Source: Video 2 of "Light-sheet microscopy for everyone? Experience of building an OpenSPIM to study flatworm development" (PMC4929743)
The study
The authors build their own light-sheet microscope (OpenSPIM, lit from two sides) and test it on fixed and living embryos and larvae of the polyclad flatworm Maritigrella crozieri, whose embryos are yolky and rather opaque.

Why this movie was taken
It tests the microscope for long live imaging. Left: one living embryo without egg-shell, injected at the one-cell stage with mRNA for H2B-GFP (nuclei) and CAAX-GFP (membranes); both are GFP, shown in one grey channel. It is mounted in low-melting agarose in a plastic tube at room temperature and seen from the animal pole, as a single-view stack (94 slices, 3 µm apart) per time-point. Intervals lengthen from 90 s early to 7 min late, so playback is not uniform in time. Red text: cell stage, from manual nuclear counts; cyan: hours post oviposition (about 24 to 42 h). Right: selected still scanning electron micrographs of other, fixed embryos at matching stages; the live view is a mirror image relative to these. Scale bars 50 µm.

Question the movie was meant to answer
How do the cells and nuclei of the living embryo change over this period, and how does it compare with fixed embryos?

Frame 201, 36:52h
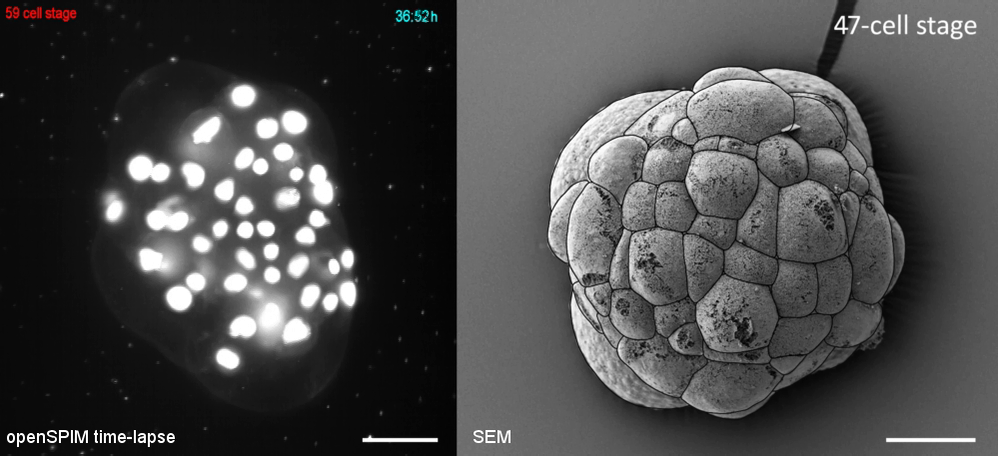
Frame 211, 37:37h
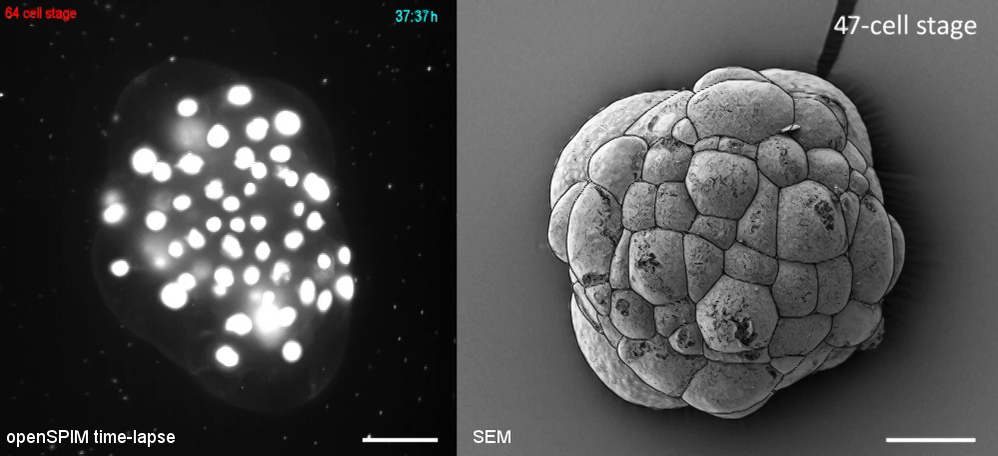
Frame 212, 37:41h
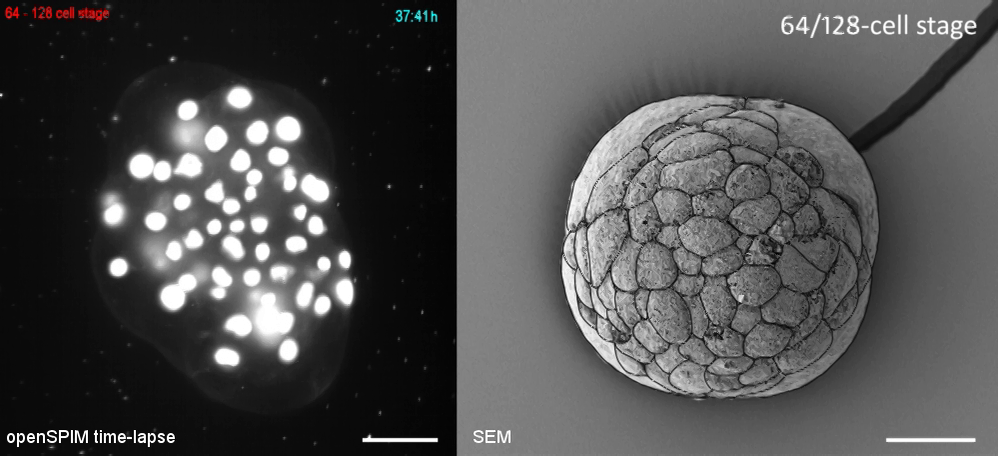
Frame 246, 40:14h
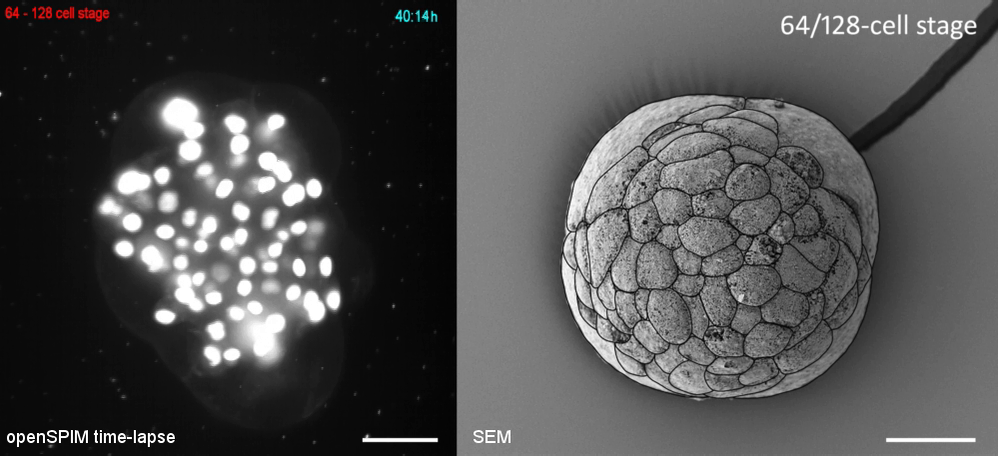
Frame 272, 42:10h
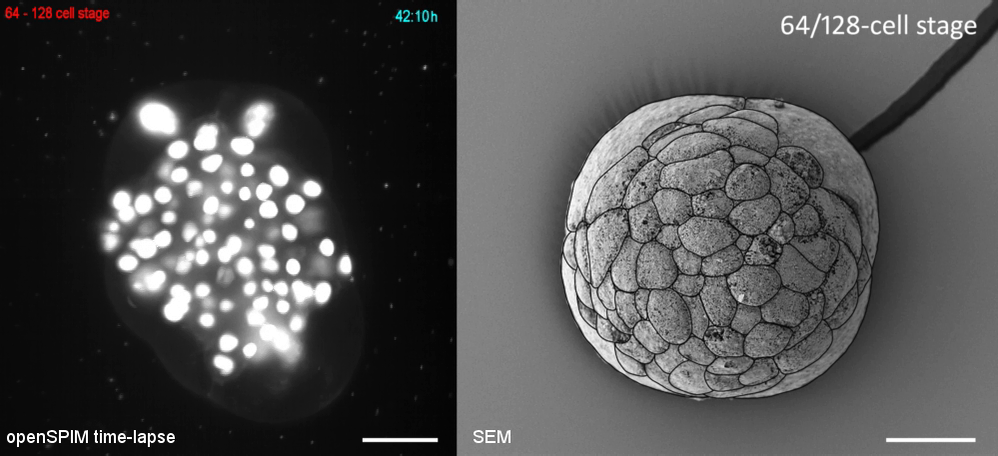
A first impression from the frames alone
Three large outer cells divide within about 20 minutes, and a similar fourth divides about 2.5 h later: a possible quadrant difference. Seen: three large, long-resting outer nuclei split at 37:05, 37:10 and 37:23 h along roughly radial axes. Another large round outer nucleus on a different side stays intact to about 39:24 h, is a bar by 39:47-39:51 h and a pair by 40:14 h. The notes describe these as separate events. Established: in spiralians equivalent cells of the quadrants often divide close together, and the D quadrant commonly breaks this symmetry. Inference: these could be one set of four equivalent cells with one quadrant delayed, which would give a nuclear-timing marker of quadrant identity in an embryo whose early blastomeres look alike. The four do not form a perfect cross around the pole and the embryo is tilted, so the true fourth member may be hidden.

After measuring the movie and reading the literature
Late-dividing "fourth" cell belongs to another set
Three matching large cells at the edge of this flatworm embryo's cell cap do divide within 18 minutes, but the similar cell that divides about 2.5 hours later traces back to a different set (the third quartet); the best candidate for the true fourth partner sits on the partly hidden right edge and divides about 1.5 hours after the trio.

The tests that would settle a quadrant difference could not be run: no 3D stacks, no second live embryo, no link to the cell that makes 4d. What follows is one embryo in projection.

In spirally cleaving embryos, cells come in sets of four, one per quadrant, and a set that breaks step can reveal which quadrant is special. The first reader saw three large outer nuclei divide together and a similar one divide 2.5 h later, and asked whether they were one set with a delayed quadrant.

The events are real. All three early nuclei split, at 37:05, 37:10 and 37:23. The late event is also real, but its timing fits two nuclei, upper right and lower left, both splitting at about 40:00-40:05.

I followed the cells backwards. In 12 of 12 tracking settings the three early cells and the upper-right late cell reach different, predicted nuclei at frame 104. From there to the 16-cell stage I linked by eye. The early cells are same-handed daughters of the north, west and south second-quartet cells, at 108, 196 and 288 degrees; a fourth nucleus at 16 degrees, on the right edge, completes the cross, which is kept to frame 200. The late cells lie between the arms and are sisters of nuclei that sank and faded, as the large vegetal cells of this species do. They are therefore third-quartet cells. Tracks are weaker for two of that set: lower right failed in 3 of 12 settings, and lower left ends in a merged blob. All four divide between 39:29 and just after 40:27, and are nearly as large as the trio, which explains the confusion. By the reader's own criterion, the named cell is not the delayed partner.

A twist remains. The right-edge candidate for the real fourth partner, traced in 12 of 12 settings, stays whole until frames 226-229 and splits at about 38:55, some 90 min after the last of the trio. Its touching neighbour divides at the same moment, so confusing those two would not change the time. The lag is seen; its identity as the fourth homologue is inferred; its cause and quadrant are untested. Against a special quadrant: the third-quartet set is itself spread over about an hour, the edge is tilted, and single views miss nuclei.

The source paper reports only stereotypical cleavage and unlabelled stills. The later paper on this species gives, in the passages read, no such timing. In the snail Ilyanassa, second-quartet daughters do differ by quadrant. A lag here would be a new case of a known kind.

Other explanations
1) Reader's reading: the four named cells are one equivalent set, one delayed. Against: NE (12 of 12 backward tracks) and SW have another origin and lie between the arms of the cross. About 4%.
2) No quadrant delay: the E homologue was misidentified and the real one divided unseen near 37:10. For: edge position, E's sister lost from view, and Fig. 4 shows that a single view misses nuclei. Against: E is continuous and large to 223 and reaches the predicted daughter in 12 of 12 settings. About 33%.
3) The lag is ordinary within-set spread or a local effect in one mounted embryo, not quadrant identity. For: 3q spread about 1 h. Not excluded; about even odds if the lag is real.
4) Time or display artefact. Clock steps uniform and consecutive frames differ from 121 to 272. Under 3%.
5) E is the D quadrant. Untested; in Ilyanassa it is 2b that lags and 2d that leads.

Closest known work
Nearest in the same species: PMC6588950 (opened, sections), OpenSPIM. Symmetric to 32 cells; 3Q nuclei sink; 4d division reveals the D quadrant. In the passages read, no division times by quadrant for second- or third-quartet daughters. Same: sinking nuclei and quartets, used here to name cells. Differs: no late 2q lag.
Nearest in kind: PMC2676505 (opened, passages), snail Ilyanassa: second-quartet daughters differ by quadrant, 2d leading and 2b lagging 15-20 then 15-40 min; third-quartet divisions strikingly asynchronous. Differs: unequal cleaver, known quadrants.
PMC2876153 (passages) and PMC4124852 (passages): M. crozieri stages, equal four cells, late D identification. PMC3379954 (passages): polyclad review. Surface 1907 (Hoploplana lineage) was not available, so prior description there is not excluded.
Left as new: at most a tentative 2q lag in one quadrant of one polyclad embryo.

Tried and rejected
NE/SW as the missing arm of the cross: rejected by angles and ancestry. Nuclear size to define the set: sizes overlap. Background glow to locate 4q nuclei and name the D quadrant: seen at S, NW and W but too saturated to assign. Forward linking alone: mislinked dividing or merged nuclei (C at about 200-208), so it was repeated backwards from before the divisions with 12 settings; SE failed in 3 of 12 and SW ended on a merged blob. Fixed-embryo movie: cannot test timing. Tests that could not be run: tracking in the 3D stacks, other live embryos, linking E to the 4d quadrant.

